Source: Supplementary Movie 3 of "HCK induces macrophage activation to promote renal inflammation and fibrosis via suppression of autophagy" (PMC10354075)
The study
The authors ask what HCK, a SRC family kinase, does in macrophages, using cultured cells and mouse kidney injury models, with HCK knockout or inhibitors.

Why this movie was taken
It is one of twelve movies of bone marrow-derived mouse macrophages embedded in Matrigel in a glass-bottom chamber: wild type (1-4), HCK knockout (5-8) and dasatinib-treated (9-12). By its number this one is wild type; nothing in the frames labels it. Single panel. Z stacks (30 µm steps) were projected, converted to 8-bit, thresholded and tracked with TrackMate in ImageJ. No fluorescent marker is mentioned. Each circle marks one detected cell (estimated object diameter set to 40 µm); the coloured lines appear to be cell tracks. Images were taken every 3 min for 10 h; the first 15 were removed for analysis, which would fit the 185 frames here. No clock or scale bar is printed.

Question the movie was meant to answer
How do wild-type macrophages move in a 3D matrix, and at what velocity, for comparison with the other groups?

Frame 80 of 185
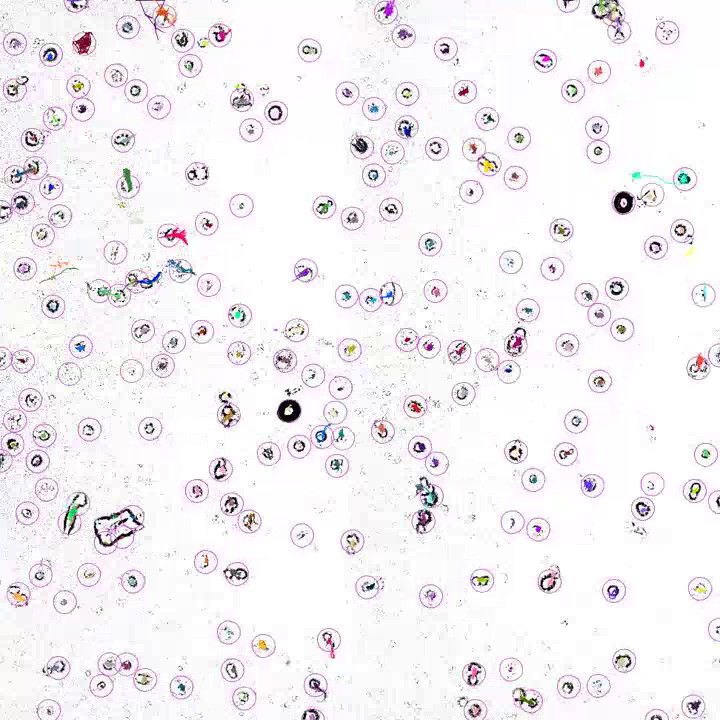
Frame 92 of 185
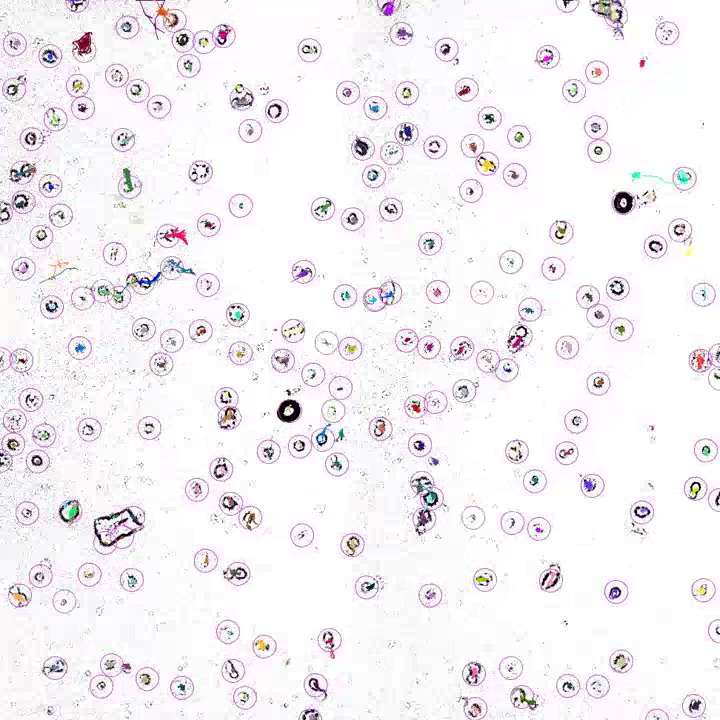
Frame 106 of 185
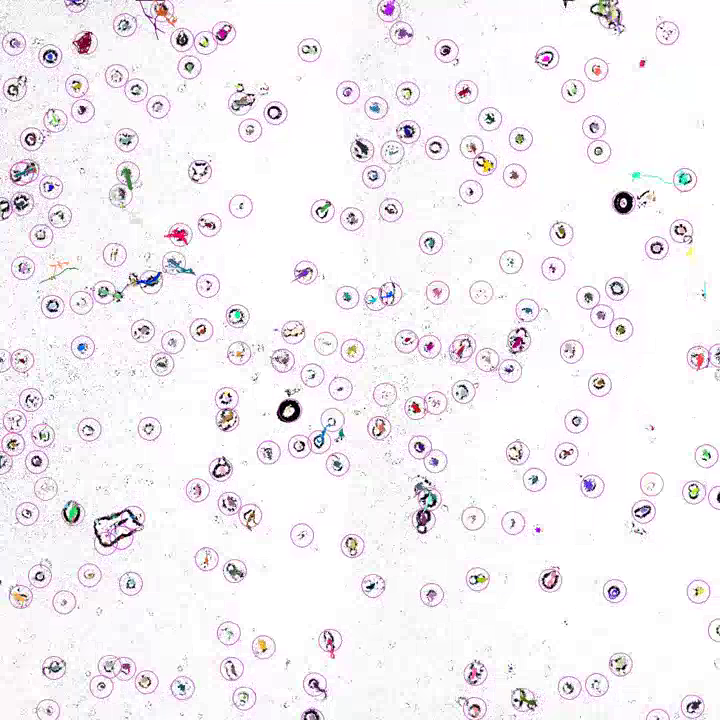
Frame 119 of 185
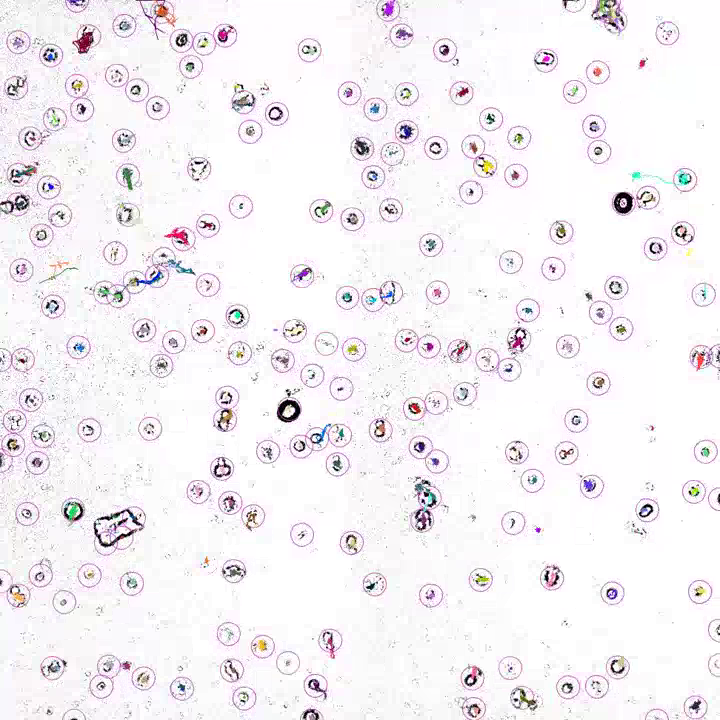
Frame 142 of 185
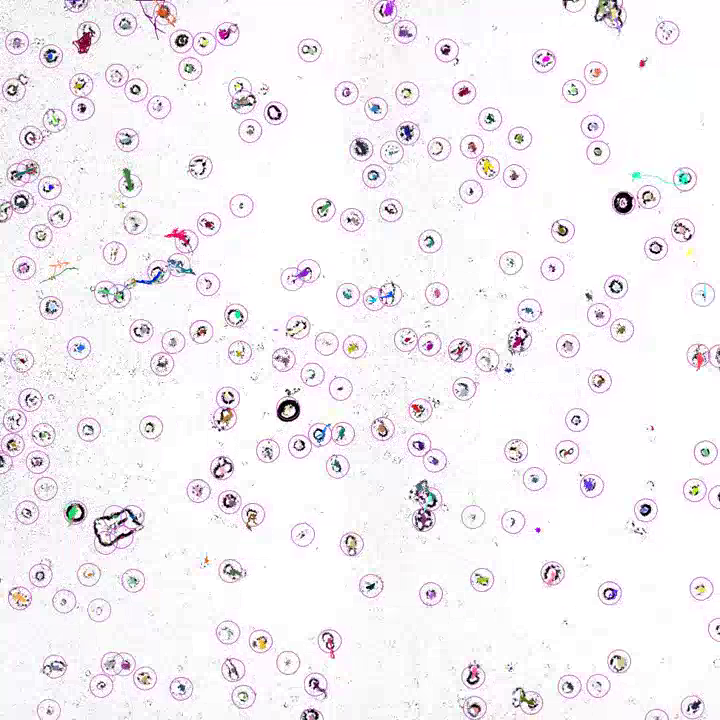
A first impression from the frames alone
Hours of lobe swinging about a held base end in one release, then lasting quiescence. Frames: until about frame 80 the object cycles between hook, spindle, pear and teardrop forms while one end stays put. By frame 85 it is short, by 90-92 nearly round, and it stays compact to the end. Inference: if it is one cell, the base was both the anchor and a condition for the protrusive activity, because losing it ended the cycling as well as the hold. Ordinary rear release would be followed by travel or new protrusion, and neither appears. A switch to a rounded, stressed or dying state, or two cells overlapping in depth, could look the same.

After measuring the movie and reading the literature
A writhing cell snaps short, then stays round
One large cell-like body in the gel (1 of 81 followed objects in this movie) stretched and bent for about four hours, lost one end within three minutes, rounded up and stayed round for the remaining five hours, with its outline movement fading over about two hours; why this happened is untested.

The cause proposed by the first reader, that the lost end was both anchor and condition for protrusion, could not be tested: no adhesion, viability or nuclear label and no z-stack. What could be measured came out mostly against it. The account rests on one object.

Seen: a large cell-like body in the lower left stretches, bends and draws in lobes for four hours, with a longest diameter averaging 37.5 px. Between frames 80 and 81, three minutes, its lower process is lost; the lower tip moves 19 px and the length falls from 43 to 23 px, while the upper tip hardly moves. By about frame 92-95 it is round, and it stays at 19.8±1.1 px to the end without re-extending. A neighbouring body is steady at this moment and the sequence has no splice.

Not upheld: the 'held base'. Both tips wander alike (median 3.1 px), although the lower makes fewer large jumps. Around frames 52-56 the body almost leaves the lower site, keeps a thin strand, refills it and carries on. Nor is the quiescence abrupt or complete: outline change falls from 0.36 to 0.26, 0.17 and 0.09, over about two hours, and the round body still drifts a few pixels. Broken outlines inflate the earlier values.

The likeliest reading is one cell retracting and rounding, about 0.55. The outline volume does not halve (2418, then 2958-3125 px³), which speaks against a cell leaving; its rise shows how rough the estimate is. Two joined cells remain possible. Injury or early death remains a serious rival: the ring becomes gapped near the end, though its area is unchanged.

Lasting shortening by at least a quarter was flagged in 4 of 81 tracks here, target included, and in 0/18, 0/24, 5/82, 0/22 and 12/110 in five other movies, with some tracking errors; lasting lengthening was flagged too. The exact sequence was recognised once and only flagged objects were checked by eye.

The paper reports velocities only. The nearest opened paper shows rounding after partial adhesion loss in HeLa cells; macrophage shape switching is also published. What is left is a single description in a 3D gel. A z-stack with labels for nuclei, adhesion and viability would decide between the readings.

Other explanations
1. Stress, injury or death with rounding as its sign (about 0.2). For: no re-extension, slow decay of surface movement, gaps in the ring in the last 20 or so frames. Against: filled area stays 264 then 266 px in 91-138 and 139-185, no break-up seen. Needed test, a viability dye, cannot be run.
2. Two cells joined or overlapping, later superposed or merged (about 0.12). For: two-lobed forms; two circles on the object in frames such as 27, 52 and 71; in the dasatinib movie a two-lobed object becomes one ring (x599,y656); the large size; the volume estimate rises. Against: single continuous outline in many frames, no second body emerges. Needed test, nuclei or z-stack, cannot be run.
3. Loss of the anchor as the specific cause of ending protrusion, the first reader's reading (about 0.05). For: order of events in one object. Against: both tips moved alike; activity survived the near-withdrawal at 52-56; activity fell over hours after 81.
4. Mitotic rounding (about 0.04). Against: about 4.6 h round with no division; arrest not excluded.
5. Image artefact such as focus jump, threshold change or splice (about 0.02). Against: stable neighbour, ordinary frame differences. A depth change of this object alone is not excluded by that test.
6. Non-cellular debris (about 0.02). Against: it repeatedly extends, bends and retracts.

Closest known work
Nearest: PMC10165398 (passages opened): interphase HeLa cells actively round after partial de-adhesion through ROCK, actomyosin and ERM. Same: adhesion loss, then rounding. Differs: flat substrate, enzyme-induced, minutes. Left as new: one unlabelled example in a 3D gel, with lasting rounding and a roughly two-hour fade of outline movement.
PMC8115330 (passages opened): zebrafish macrophages in matrix switch between round, amoeboid, star-like and elongated shapes. Same repertoire; passages read do not show one-step collapse with lasting rounding.
PMC4848558 (passages opened): human monocytes flutter in loose collagen and are lobular in dense gel; warns that projections mislead about shape. Resembles the bending phase.
PMC3086868 (passages opened): low adhesion gives small round keratocytes, still with variable protrusion; different cell, 2D.
PMC3782453 (passages opened): rounded/amoeboid Theileria-infected macrophages migrate in Matrigel, so roundness alone need not mean rest.
Searches gave no closer title or abstract. The 2010 HCK paper cited in the peer review (PMID 19897576) was searched for but not found, so not read.

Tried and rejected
First outline segmentation lost faint lobes and was replaced (then 21). First cross-movie survey missed the target itself and was discarded as insensitive; the revised one recovers it at frame 81. An abrupt-collapse filter gave 15 hits including the target (called at 78), but several inspected hits were crowding or relinking errors, so no rate is taken from it. Low Feret values in frames 1-5, 33 and 60 were not counted as earlier compact states: by eye a faint upper lobe dropped out. This choice favours the reading that the rounding was unique. Genotype comparison rejected: few events, unequal density.

